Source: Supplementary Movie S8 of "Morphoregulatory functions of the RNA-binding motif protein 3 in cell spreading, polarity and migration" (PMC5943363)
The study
The authors raise or lower the level of RBM3, a cold-inducible RNA-binding protein, in cultured cells and examine cell shape, spreading and movement. One of their tests is a scratch wound assay in NIH 3T3 mouse fibroblasts.

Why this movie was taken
It is one of two wound movies (S8 and S9), which compare control cells (transfected with EGFP) with cells given an siRNA against RBM3. The file's caption does not say which condition it shows; from the order in the text it is probably the control, but this is not certain. Cells were grown to near confluency on fibronectin-coated glass, a cell-free gap about 300 µm wide was scratched with a toothpick, and the gap was filmed live overnight at 35-37 °C and 5% CO2. Single greyscale panel: the cell sheets lie above and below the dark, horizontal gap. The imaging mode is not stated. Frames were probably taken every 5 min, as in the paper's other live imaging. No clock or scale bar is visible in the first and last frames.

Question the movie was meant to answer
How do the cells at the two edges behave after the scratch, and does the width of the gap change over time?

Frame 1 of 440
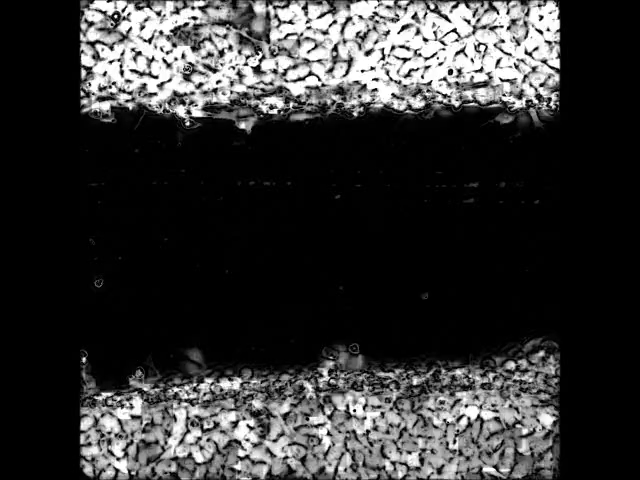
NIH 3T3 fibroblasts grip the fibronectin-coated glass through integrins and, near confluency, hold one another back by contact inhibition of locomotion. A scratch removes neighbours on one side. In other fibroblast wound assays, cells at the free edge then polarise: Rac and Arp2/3-driven actin pushes out a lamellipodium, new adhesions anchor it, and myosin pulls the rear forward. Fibroblasts have weak cell-cell junctions, so they tend to advance as loosely connected individuals rather than as a tight sheet. The experiment asks whether this response depends on RBM3, which binds RNAs and could affect migration through the proteins cells make. This is probably the control, but that is not certain.

Here the system is freshly wounded and has barely begun to respond. Both sheets are densely packed, and the gap is almost empty, holding only a few small round bodies, probably dislodged cells or debris, and faint streaks parallel to the wound, probably scored coating or residue left by the toothpick. Crowded, rounded material lines both margins, especially the lower one, suggesting cells torn loose or rolled back by the scratch. A few edge cells already extend short processes into the gap, but one frame cannot distinguish early protrusion from cells stretched by the wounding.

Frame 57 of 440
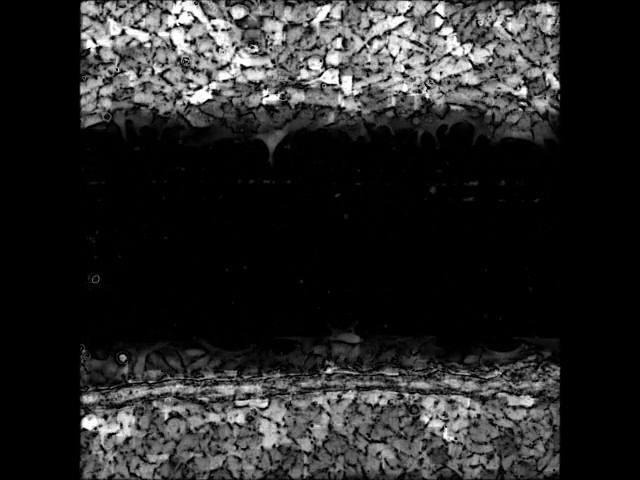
Both sheets have switched from recovering to invading, and the gap is about a tenth narrower (roughly 2.3 h, taking 5 min per distinct image, since the file shows each image for two frames). The response lags: until about frame 20 (45 min) neither front gains ground, and the upper margin even bows back in places, probably recoiling under contractile tension. Edge cells then push out thin, faint lamellae, flatter than the crowded cells behind if contrast follows thickness. By now the upper front is scalloped, with pointed processes separated by concave arcs. This fits cells anchored at adhesive tips while myosin tension pulls the free membrane between them inward. One tapered cell leads its neighbours.

At the lower margin, the crowded, rounded material has become a compact ridge parallel to the wound, so much of it was probably folded-back sheet rather than loose debris. The ridge barely advances; flat cells spread out ahead of it from about frame 20, probably crawling from beneath or from its edge. Lamellipodial actin probably drives both fronts, but no marker shows it.

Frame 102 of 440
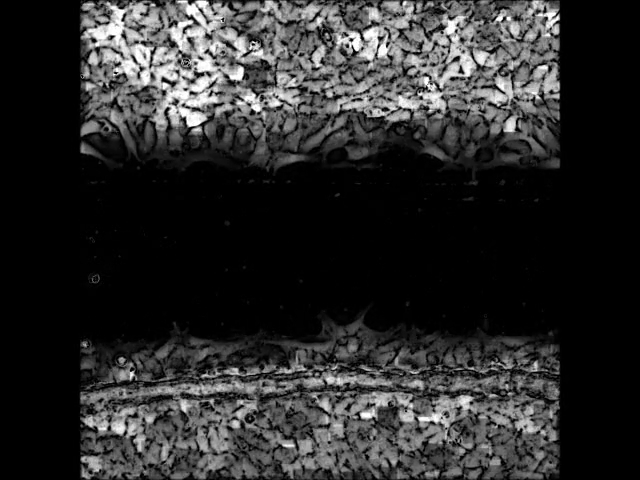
The upper sheet is now advancing as a broad front instead of behind a single leader, and it does nearly three quarters of the closing: the gap loses about a further sixth of its original width (about 1.9 h at 5 min per distinct image). If the scratch was about 300 µm wide, the upper front moves at roughly 19 µm/h and the lower at about 8. The earlier leader gains much less than its neighbours. Its tip broadens, a second cell comes to lie beside it, and neighbours draw level, filling most arcs with thin lamellae so the edge becomes straighter. Its tip stalls just short of the scored streaks, perhaps because that substrate is less adhesive, though lost traction or polarity would look similar.

Behind this edge, cells lengthen toward the gap while those farther back still lie largely parallel to it. Space opened by the front, or pulling through weak junctions, could orient these followers.

The lower front advances more slowly but steadily along most of its length, and one cell group sends out two diverging processes, probably competing protrusions. Its ridge stays put, so it may be holding back the cells behind it.

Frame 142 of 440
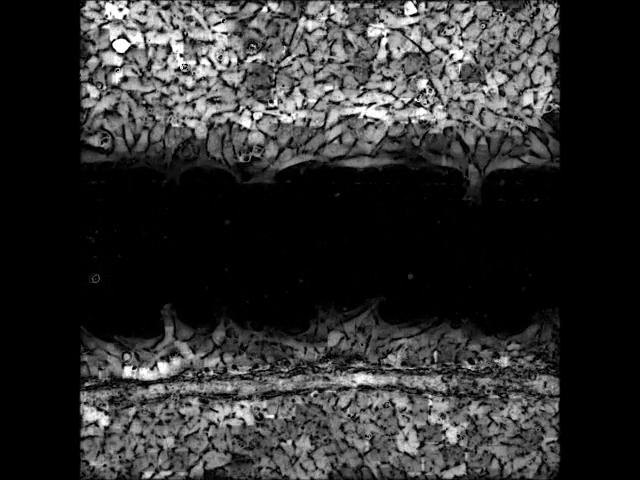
At the upper margin, the older leader's place passes to its neighbour as a tip cell leaves the edge to divide. Around frames 109-122 that cell pulls back and rounds up, leaving thin strands, probably retraction fibres, and a pocket at the margin; by frame 135 two bodies lie in its place. Entry into mitosis takes apart focal adhesions (PMC9106588), so this cell's own traction is probably lost. The site does not retreat, however: the adjoining cell reaches the first streak while its partner rounds, then spreads along it. Adhesions can shrink several hours before mitosis (PMC6122981, HeLa cells), so approaching division may have contributed to the earlier stall. Another leader crosses that streak and reaches the second, so the streaks are at most a partial barrier.

Beside that leader, cells close a deep recess: thin processes meet across it by about frame 125 and the space behind fills, so lamellar spreading overcomes whatever held that arc. Elsewhere the upper edge gains little and arcs remain between leaders, consistent with myosin tension between anchored tips. The lower front now gains slightly more on average: new pointed processes emerge, and lamella partly fills the space between the two diverging ones. The gap narrows only modestly (about 1.7 h at 5 min per distinct image).

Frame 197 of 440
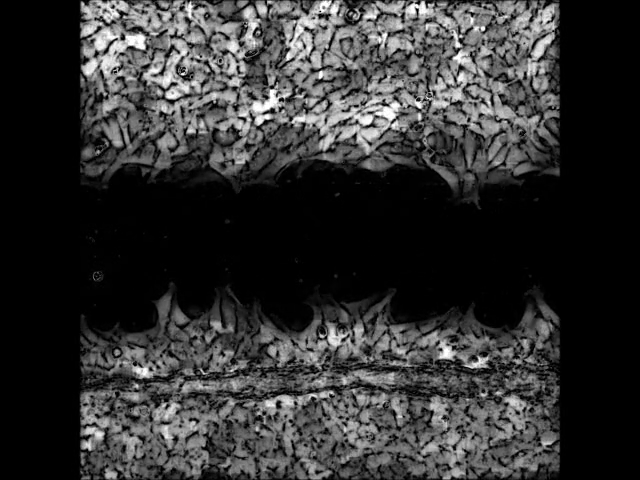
The lower sheet is now clearly the faster side, mainly because it keeps its earlier pace while the upper sheet slows, and it closes the gap through separate groups of leaders instead of a continuous front. Its tips reach steadily farther into the wound and a new group emerges toward one end, while the deep arcs between them advance much less. That is what loosely joined fibroblasts should do if anchored leaders make the gains and tension holds back the free edge between them. Elongated cells converge behind the tips and occupy the two diverging processes, so leaders are probably recruiting followers. The ridge still has not moved, so this growing zone is probably fed by cells slipping past it, and division ahead of it adds more: between two leaders one cell rounds up by about frame 169 and splits around frames 182-188, and its daughters are flattening by frame 197. Two dark rounded outlines elsewhere near the front could be another division.

The upper side gains less. The leader at the second streak barely moves and its tip narrows, although followers fan in behind it. Another tip sharpens and advances beyond the first streak, and faint lamella spreads beside it. The gap narrows again, unevenly (about 2.4 h at 5 min per distinct image).

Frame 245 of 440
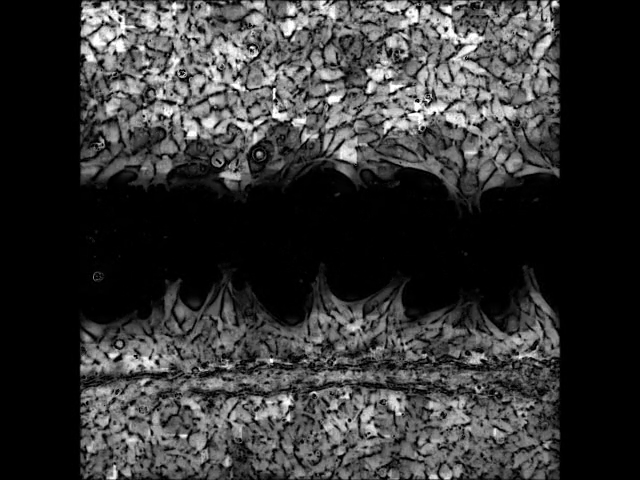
The lower sheet still closes most of the gap, now as sharp wedges of cells. Most tips lengthen steadily while several arcs between them barely advance (about 2 h at 5 min per distinct image). Elongated followers converge on each tip, so leaders probably gain traction while myosin tension along the free edge holds back the cells between. Of the two rounded outlines near this front, one flattens within about 20 min while the other shrinks to a small dark body, so they were not clearly daughters of one division. The ridge remains fixed.

The upper side gains mainly by filling in. Around frames 205-221 a process meets its neighbour and encloses a cell-free pocket that persists to frame 245; much of the edge elsewhere levels near the first streak, again suggesting a partial barrier. Cells curve along the large arc, as expected under tension. Behind the older leading tip, two cells round up around frames 229-241, one with a bar that is probably a metaphase plate. The thicker part of that tip draws back a few micrometres, while the thin lamella ahead of it slows but does not retreat. Mitosis may be costing this site traction, but the second-streak leader's thicker tip draws back as far with no rounded cell seen beside it.

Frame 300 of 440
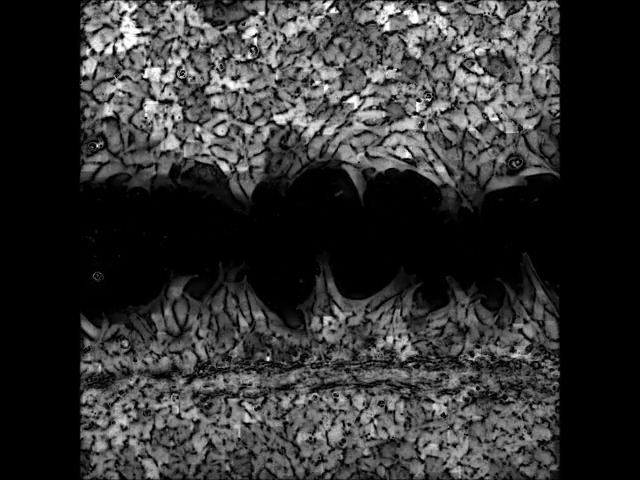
At the older upper tip, the two rounded cells complete division without a clear restart of the front. One splits around frames 253-261 and the other around 261-273, and their products flatten by about frame 282 as the blunt tip becomes a wedge. The thin lamella ahead of the tip keeps advancing while the cells are still rounded, and the thicker tip creeps forward at much the same slow pace before and after respreading. Mitosis therefore seems to remove local traction at most partly, and neighbouring cells keep the site moving. Another follower, behind the second-streak leader, rounds up by about frame 259 and gives way to smaller bodies around frame 274, probably also dividing. The upper edge otherwise gains little: a neighbouring process lengthens between two stationary arcs, the lamella that enclosed the pocket has withdrawn, probably under tension, and the leader at the second streak stays put. Another cell behind this edge is rounded from about frame 276, and by frame 300 its interior begins to split.

The lower sheet advances more, partly by adding leaders. Two pointed processes grow where one broad group stood, and another tip bends toward its neighbour around a cell-free bay. Established tips gain modestly while the deepest arcs hold, so the gap narrows slowly (about 2.3 h at 5 min per distinct image). The ridge stays in place, but its outline fades near one end, perhaps as folded cells flatten.

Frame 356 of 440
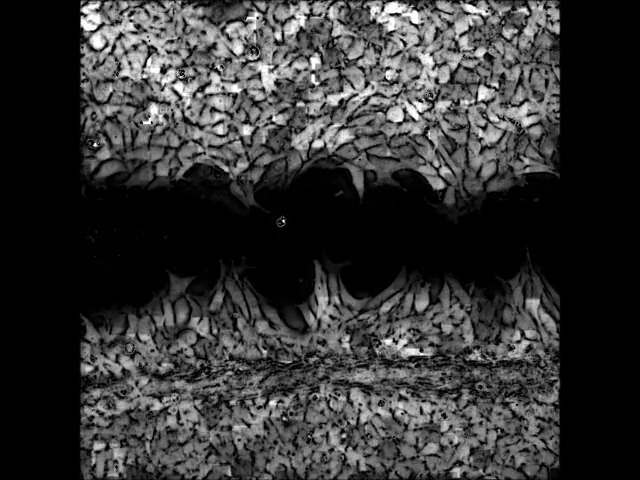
The upper edge now gains mainly by spreading between leaders, while the leaders nearly stall, so the narrowest part of the gap hardly changes (about 2.3 h at 5 min per distinct image). At the upper margin, cells along a formerly smooth arc flatten, and from about frame 334 push a thin lamella into it that reaches toward the second-streak leader and nearly encloses a lens-shaped pocket, still open at one end. Lamellipodial protrusion is probably outcompeting contractile tension there; of two earlier bridges across recesses at this edge, one filled in and one withdrew. The older leader extends a slender process as flat cells fill the notch beside it; the second-streak leader broadens with little advance.

In the lower sheet, which still makes the larger average gain, cells occupy the bay beneath the bent tip and a neighbouring bay. The central tip spreads sideways, perhaps because its traction is no longer focused forward.

The rounded cell behind the upper edge divides. Its contents separate into two around frames 300-306, two daughters lie side by side by frame 312, and they flatten into the sheet by about frame 330. It had stayed round for roughly an hour before splitting, within the usual range for mitosis, so cells at this margin are still cycling as the leaders stall.

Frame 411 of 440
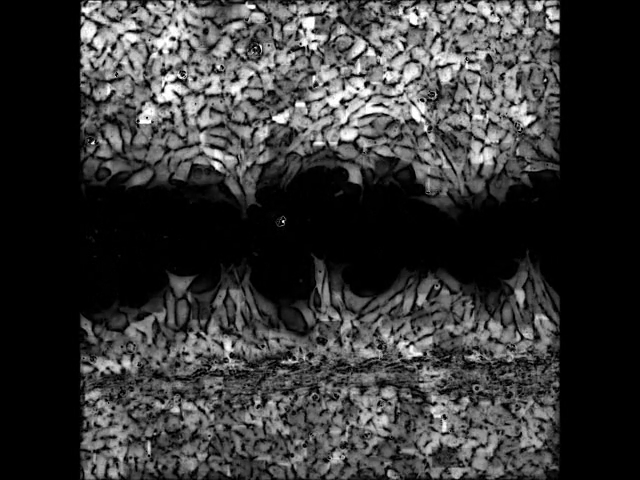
Closure has nearly stalled at most leaders, and the upper sheet makes many of its small gains between them (about 2.3 h at 5 min per distinct image). The thin lamella at the lens-shaped pocket joins an arm from the second-streak leader and seals it around frames 368-383, but this long bridge then parts: the arm shortens and thickens against the leader, while thin cell arms still span the upper part of the pocket. Spreading fills much of this recess, yet a fibroblast bridge again fails, probably because tension exceeds its adhesion. Farther along, a flat cell occupies the recess beside the older leader.

That leader withdraws its slender side process and, from about frame 402, sends a new process more directly across the gap, so the narrowest opening shrinks again. Loss of the competing protrusion may have refocused its traction. The second-streak leader stays put. Behind the deepest upper arc, which barely moves, elongated cells align in curved bands, as expected if tension is shared over several cell rows. A rounded cell in the sheet behind this edge gives way to smaller bodies around frame 370 and is gone by frame 383, probably a division.

The lower tips hold position, and the central one loses some of its sideways spread. Traction and tension may be nearly balanced, though substrate damage or slowing motility could also explain the stall.

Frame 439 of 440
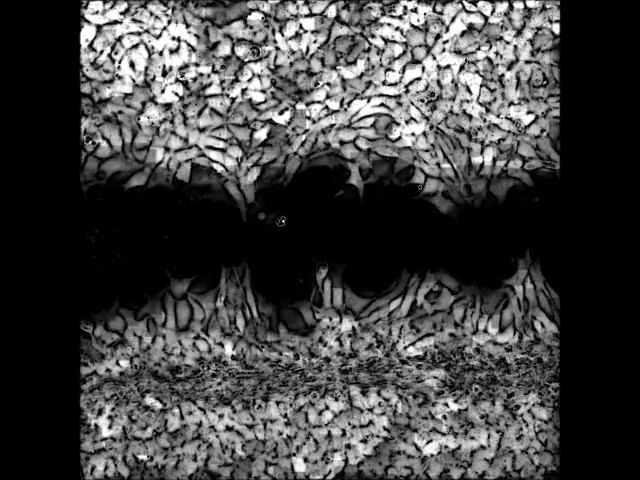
The fibroblasts end the recording close to stasis, with the wound still open at about 40% of its starting width (about 1.2 h at 5 min per distinct image). The upper edge makes the only clear gains. The older leader's new forward process thickens and reaches several micrometres farther by about frame 426, then holds. Beside the deepest arc, which does not move, a slender process keeps its reach but thickens toward its tip, and neighbouring lamella joins its side around frames 430-436, as if spreading cells were consolidating an existing adhesion. The leader at the second streak stays put.

Below, most tips hold, but the central one draws back. Its tip cell shortens gradually, then in the last few frames thickens and rounds at its end, leaving a faint strand ahead of it, probably a retraction fibre. This looks like the start of rounding, perhaps for division, but the movie ends too soon to show the outcome. A small round body that drifts in beside the older upper leader by frame 420 then stays there, probably a loose cell or debris rather than a migrating cell.

Both sides therefore narrowed the gap through leaders and intermittent filling, with progress slowing late. The companion wound movie ends long before this stage, so the stall cannot be linked to RBM3.

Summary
Scratching NIH 3T3 fibroblasts frees them from neighbours on one side, and edge cells spread and crawl into the gap, probably by lamellipodial protrusion, adhesion and contraction. The file shows nearly every image twice: 440 frames hold 223 distinct images, so at 5 min each the movie lasts about 18.5 h, which fits "overnight". Both edges lagged until about frame 20 (45 min), then advanced on thin lamellae, the upper one leading until about frame 102 (4.3 h), at up to roughly 19 µm/h if the scratch was 300 µm wide. The lower sheet, its torn margin compacted into a fixed ridge, kept a steady 7-8 µm/h to about frame 245 (10.3 h) and became the faster side as the upper slowed, sending out wedges of leaders and elongated followers. Concave arcs held between tips, probably under myosin tension; some recesses were bridged and filled, other bridges gave way. Several cells near both edges divided. From about frame 300 (12.7 h) most leaders nearly stalled, and by frame 439 (18.5 h) the wound remained open.

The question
The movie answers the descriptive question clearly for this one wound. Cells at both edges migrate inward, and the gap narrows unevenly. Its average width falls to about 90% of the start by frame 57, 73% by frame 102, half by frame 245 and 40% by frame 439, when the narrowest opening is roughly a sixth of the original width. The broad advance shows in frames 57-102, leader-driven closure in 142-245, and slowing with local filling in 300-439. It does not test RBM3. The companion movie (S9, probably the knockdown by file order) also shows a compacted ridge, pointed tips and arcs; its gap falls to about 73% over its 74 images, against about 65% here at the same image number. Its start state and width differ, its interval and scale are not known, and each condition has one wound. Division and migration both contribute cells, and their shares were not measured.

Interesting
1. Division relieves single cells of traction but hardly stops the front. A tip cell rounded around frames 109-122 while its neighbour reached farther; two cells behind the same tip rounded around 229-267, the thick tip drew back a few micrometres, yet its thin lamella kept advancing. Another leader drew back similarly with no rounded cell seen beside it. Sure of the divisions, unsure of their effect on advance. Test by tracking nuclei and measuring tip traction with and without a division blocker.

2. Tension may preserve deep arcs. The deepest upper arc barely moved from about frame 122 to 439, some 13 h, while curved bands of cells aligned behind it. In other two-dimensional fibroblast wounds, inhibiting Rho or contractility sped closure (PMC4799373), which fits tension opposing advance, though poor local substrate could also hold the arc. Moderately sure. Test by cutting the edge with a laser and measuring recoil, imaging myosin, or applying a mild ROCK inhibitor.

3. The damaged lower margin stayed as a ridge, yet its sharp borders at frame 102 had dissolved into fibrous texture by 439. Folded sheet may be reintegrating, or aligned cells or matrix may be accumulating. Unsure. Test by confocal imaging with membrane and fibronectin labels, and compare closure using a removable barrier.

